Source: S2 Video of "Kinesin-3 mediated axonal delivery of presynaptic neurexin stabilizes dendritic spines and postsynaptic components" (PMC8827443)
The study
The authors use the nematode C. elegans to follow how synapses from cholinergic motor neurons onto the dendrites of DD GABAergic motor neurons are built and kept during larval life. These dendrites carry small finger-like protrusions, called dendritic spines.

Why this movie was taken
It is part of the live imaging of the actin cytoskeleton in the DD dendrite at different ages. This is the DD1 neuron of a wild-type animal at the L4 larval stage (about 42–50 h after hatch); a companion movie shows a younger larva, 16 h after hatch. Green is GFP::UtrCH, a Utrophin actin-binding domain fused to GFP, expressed in DD neurons with the flp-13 promoter; it labels F-actin. Worms were immobilised with muscimol in a PEG hydrogel and imaged by confocal z-stacks. Single panel, labelled "actin L4"; "CB" marks the cell body at the right. One image every 5 min, 15 frames, played at 3 frames per second. No clock or scale bar is visible.

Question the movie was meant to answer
How does the distribution of F-actin in the DD dendrite behave over time at this stage?

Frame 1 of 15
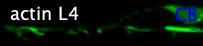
DD1 is a GABAergic motor neuron whose ventral neurite changes role early in larval life: it first releases transmitter, then is rebuilt into a dendrite that receives acetylcholine from cholinergic motor neurons, while its output moves to the dorsal side. By L4 that remodelling is known to be complete, and many of the inputs contact short dendritic spines. In spines generally, branched actin filaments support the protrusion and help anchor receptors, and their turnover lets the spine change shape. GFP::UtrCH binds F-actin, so its signal reports where filaments are concentrated, though local dendrite thickness and probe level also contribute.

At the start, DD1 holds its F-actin in separate patches rather than evenly along the dendrite. The stretch beneath the cell body is richest, and smaller patches farther out are divided by dim gaps. Several patches extend short projections to the side of the shaft, most clearly at the far end, and these are probably spines. The soma carries a weaker, diffuse signal, and the thin process linking it to the dendrite is faint.

The series will test whether these patches persist, as expected of established spines, or whether F-actin moves between them. One frame cannot separate the two.

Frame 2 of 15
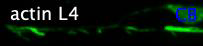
DD1 keeps its F-actin in the same places over these five minutes. Each patch seen at the start is still there, from the rich stretch beneath the cell body to the forked patch at the far end, and the dim gaps between them have not filled. The short side projections also keep their positions, so nothing has visibly travelled along the shaft.

In spines of mammalian neurons, most filaments belong to a pool that turns over in under a minute, beside a slower pool lasting about 17 minutes (PMC4122166). If DD1 is similar, its patches are probably held by local assembly balancing disassembly, perhaps anchored at synaptic sites. UtrCH shows where filaments are, not how fast they are replaced, so long-lived filaments would look the same.

The amounts do change. One arm of the far-end fork gains about a quarter of its signal, while the tip of the upright middle projection, the small patches beside it and the shaft just short of the rich stretch each lose roughly 15–25%. Opposite changes at many sites at once suggest the worm settling or tilting in its gel at least as much as local remodelling. One interval is too short to call the pattern stable.

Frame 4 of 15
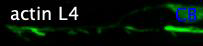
DD1 still holds its F-actin at the same sites after about 15 minutes. The forked far-end patch, the rich stretch beneath the cell body and the smaller patches between them all remain in place. No patch has moved along the dendrite or appeared in a gap, which strengthens the idea that each site is maintained locally.

The clearest movement is outside the dendrite: the soma edge and the thin process shift away from it and the process begins to bow, while the dendrite stays put. This is probably the body relaxing or rolling slightly in the gel. In the same minutes the soma-side end of the rich stretch changes, as its lower strand brightens by about a quarter and a dim wedge starts to open above it. A roll could separate two overlapping strands in this way, so this need not be new F-actin.

The small upright projection in the middle of the dendrite also changes. The bright spot at its tip dims over both intervals, while its base holds. A spine can probably lose some filaments at its head without being withdrawn, if disassembly briefly outpaces assembly, but a change of angle would look similar. The shaft between the junction patch and the rich stretch has dimmed too. If the tip brightens again at the same place, that would favour fluctuation around a fixed site over loss of the spine.

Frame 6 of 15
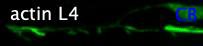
DD1 keeps its F-actin sites in place through about 25 minutes. The forked far-end patch and every smaller patch hold their positions, and the gaps have gained no new patch. The rich stretch keeps its abrupt outer end, but its soma-side end now reads as two strands, a bright lower one that has gained further and a weaker upper one arching over a dim wedge. The soma and thin process are still easing away from the dendrite, so a slow roll that pulls overlapping strands apart is probably a better explanation than filament assembly.

The small upright projection in the middle of the dendrite has not faded further. It stays on the same base and its tip, though not recovered, is no weaker, so the earlier dimming was not the start of a withdrawal. The difference is close to frame-to-frame flicker.

The shaft of the far-end patch brightens by about a fifth in one step and the faint, slender branch below it also persists, reading as slightly more continuous. The step's outline is sharpened by video compression, so its extent is uncertain. Exploratory filopodia in other neurons often extend and retract within minutes, so the persistence of these side projections fits established spines better, though a longer record is needed.

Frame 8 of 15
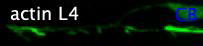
DD1 appears to be adding F-actin within one existing site while the rest of its pattern holds. In the patch just on the soma side of where the thin process joins the dendrite, the short downward projection brightens in two successive steps over these ten minutes, by more than half in all, ending as a compact spot on its junction side, while the upper arm of the same patch changes by under a tenth. The gaps on either side stay dim and no patch has travelled in, and the adjoining shaft loses nothing, so the filaments were probably assembled or gathered there.

This projection had kept a steady signal until about 20 minutes; the earlier dimming was in the patch's upper arm and the shaft beyond it. The rise therefore takes it above its starting level and is not a recovery. If the projection is a spine, assembly at its head has probably outpaced disassembly for a while, which could enlarge or reshape it. In other L4 and young adult DD neurons, the actin probe LifeAct also fluctuates at spines more than a cytosolic marker does (PMC6802951).

The steady neighbours argue against a focus change across the whole dendrite, but the base of the upright middle projection also gains signal, and a small tilt could concentrate signal in both. Compression sharpens the spot's edge, so its size cannot be trusted.

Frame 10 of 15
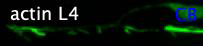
DD1 keeps its F-actin pattern through about 45 minutes, with every patch and side projection in place and the gaps between them still dim. The short downward projection near the junction with the thin process goes on gaining, more slowly, and reaches about twice its starting signal. It does not lengthen, and the shaft on its soma side is unchanged, so the added filaments have stayed within that site. The gain has now built up over about 25 minutes, too steadily for simple flicker, which supports enlargement or reshaping of a spine, though a slight change of angle is not excluded.

The upright middle projection has kept its weaker tip, but its base is now clearly brighter than at the start, so it reads as an even column instead of a bright head. Its F-actin may have spread from head to neck, or the projection may be seen from a new angle.

The lack of exchange between patches suggests that filaments, or the proteins that promote their assembly, are retained locally, perhaps by scaffolds at the synaptic inputs. The fast pool of spine filaments in other neurons turns over well within five minutes, so a stable pattern could still hide rapid replacement. At this age DD1 therefore shows stability of position, which need not mean that the filaments themselves are stable.

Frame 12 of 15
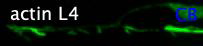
DD1 keeps every F-actin site in place through about 55 minutes, and the one site that had gained signal now gives some of it back. The downward projection beside the junction with the thin process dims in each of these two intervals, losing about a sixth of its peak, while the upper arm of the same patch and the nearby gaps hardly change. It is still well above its starting level and its base and length hold, so the projection has not been withdrawn. The site seems to be fluctuating around a raised filament content, probably as local assembly and disassembly drift in and out of balance. Whether the rest of the gain lasts is not yet clear.

The slender branch below the far-end patch is marginally fainter, and the shaft just on the soma side of that patch slightly fuller. Both changes are within the flicker of dim structures. The dendrite's summed signal stays level, so general bleaching does not explain the projection's loss, although a small tilt could contribute. No patch has crossed a gap, which still favours local upkeep of F-actin over exchange along the dendrite.

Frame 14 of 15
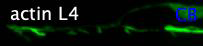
DD1 has now kept its F-actin at the same sites for about 65 minutes. The rich stretch beneath the soma, the forked far-end patch and the small patches between them remain in place, with no new patch in the gaps and no projection withdrawn. The projection beside the junction with the thin process stays on its base and holds steady, below its peak but well above its starting level. Its small ups and downs are within flicker, so they show neither continued loss nor a second gain.

At this age DD1 therefore seems to confine F-actin remodelling to established sites, probably because synaptic scaffolds hold the proteins that nucleate and stabilise filaments there. Pulses of F-actin that formed and dissolved between five-minute images would be missed. Muscimol, which activates GABA receptors, may also alter circuit activity, so remodelling driven by normal synaptic input could be under-represented. Whether this stability is specific to L4 needs the younger larva for comparison.

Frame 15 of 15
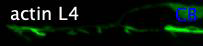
DD1 ends the series, at about 70 minutes, with its F-actin at the same sites where it began. Over the last five minutes the projection beside the junction with the thin process stays on its base and brightens by about a tenth, regaining roughly half of what it had lost since its peak while most other sites change less. One step is little to go on, but it fits continued fluctuation at a raised level. The far-end fork, the smaller patches and the rich stretch beneath the soma hold, and the gaps stay dim.

Taken together, the movie answers its question for this L4 dendrite: F-actin stays in fixed patches and side projections, and its local amount varies, most strongly at one projection that about doubled. That fits established spines whose filaments are probably renewed in place, but without a synaptic marker or a turnover measurement, neither the anchor nor the renewal is shown. The gain and partial loss at that projection remain the best candidate for remodelling, and a small tilt could still explain part of them. This is one neuron, followed for just over an hour, so slower growth or loss of spines would be missed.

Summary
DD1's ventral neurite, remodelled earlier in larval life, serves at L4 as a dendrite receiving cholinergic input, partly on spines. GFP::UtrCH reports where its F-actin is concentrated.

From 0 to about 70 min, DD1 kept F-actin in the same separate places: a rich stretch beneath the soma, a forked far-end patch, and smaller patches with side projections, probably spines, between them. The gaps stayed dim, and no patch visibly travelled, appeared or was lost.

Local amounts varied. The projection beside the junction was steady to about 20 min, about doubled by 45 min, lost about a sixth of its peak by 55 min and regained about half of that loss by 70 min. The tip of the upright middle projection dimmed by 15 min and stayed dim, while its base brightened. Meanwhile the soma and thin process shifted away from the dendrite, mostly in the first 35 min, and the soma-side end of the rich stretch came to show two strands, so a slow roll accounts for some of the changes. DD1 probably adjusts F-actin within established sites, through local assembly and disassembly held by synaptic scaffolds. The movie shows neither filament turnover nor the scaffolds.

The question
F-actin in this L4 dendrite is patchy and positionally stable, with local changes in amount. The movie answers this clearly for distribution at five-minute sampling over 70 min: frames 1, 4, 8, 12 and 15 show the same patches, projections and dim gaps. In the companion movie of a 16 h larva, at the same sampling, patches merge and break up between frames, so such rearrangement would have been visible here; that larva also shifts as a whole, and one animal of each age cannot establish an age difference. The movie answers only partly how dynamic the actin is. Frames 5 to 10 show the clearest local change, but tilt could contribute, video compression may hide small changes in dim patches, and rapid filament replacement would be invisible. Pulses shorter than five minutes could also be missed. Other DD neurons at L4 and young adult stages, imaged with LifeAct every 3 min, showed spine F-actin fluctuating more than a cytosolic marker (PMC6802951), which agrees with fixed sites of varying content.

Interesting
1. The projection beside the junction about doubled its F-actin over 25 min, while the upper arm of the same patch changed little, and it stayed well above its starting level. This could be spine-specific assembly, perhaps following local input. Most of the soma's shift was over before the signal peaked, which weakens tilt as the cause without excluding it. Confidence is moderate for the gain, low for its cause. Faster volumetric imaging with a membrane marker and postsynaptic calcium would test it.

2. The middle projection's tip and the shaft between the junction patch and the rich stretch both dimmed within the first 15 min and did not recover, while one arm of the far-end fork and, later, the projection's own base brightened. Bleaching fits poorly, because the dendrite's summed signal did not fall. The worm settling in its gel is the simplest explanation, but F-actin moving from the projection's head to its neck is possible. Confidence is low. Imaging with a cytosolic reference, with and without muscimol, would help.

3. The rich stretch beneath the soma ends abruptly at a place that held for 70 min, yet its other end separated into a brighter lower strand and a weaker upper one. Two overlapping neurites or branches, seen from a slowly changing angle, would explain both; a distinct dendritic compartment remains possible. The edge and the two strands are clear, but their meaning is uncertain. Single-neuron labelling with membrane and acetylcholine receptor markers would distinguish these, and photobleaching F-actin on either side would compare turnover.

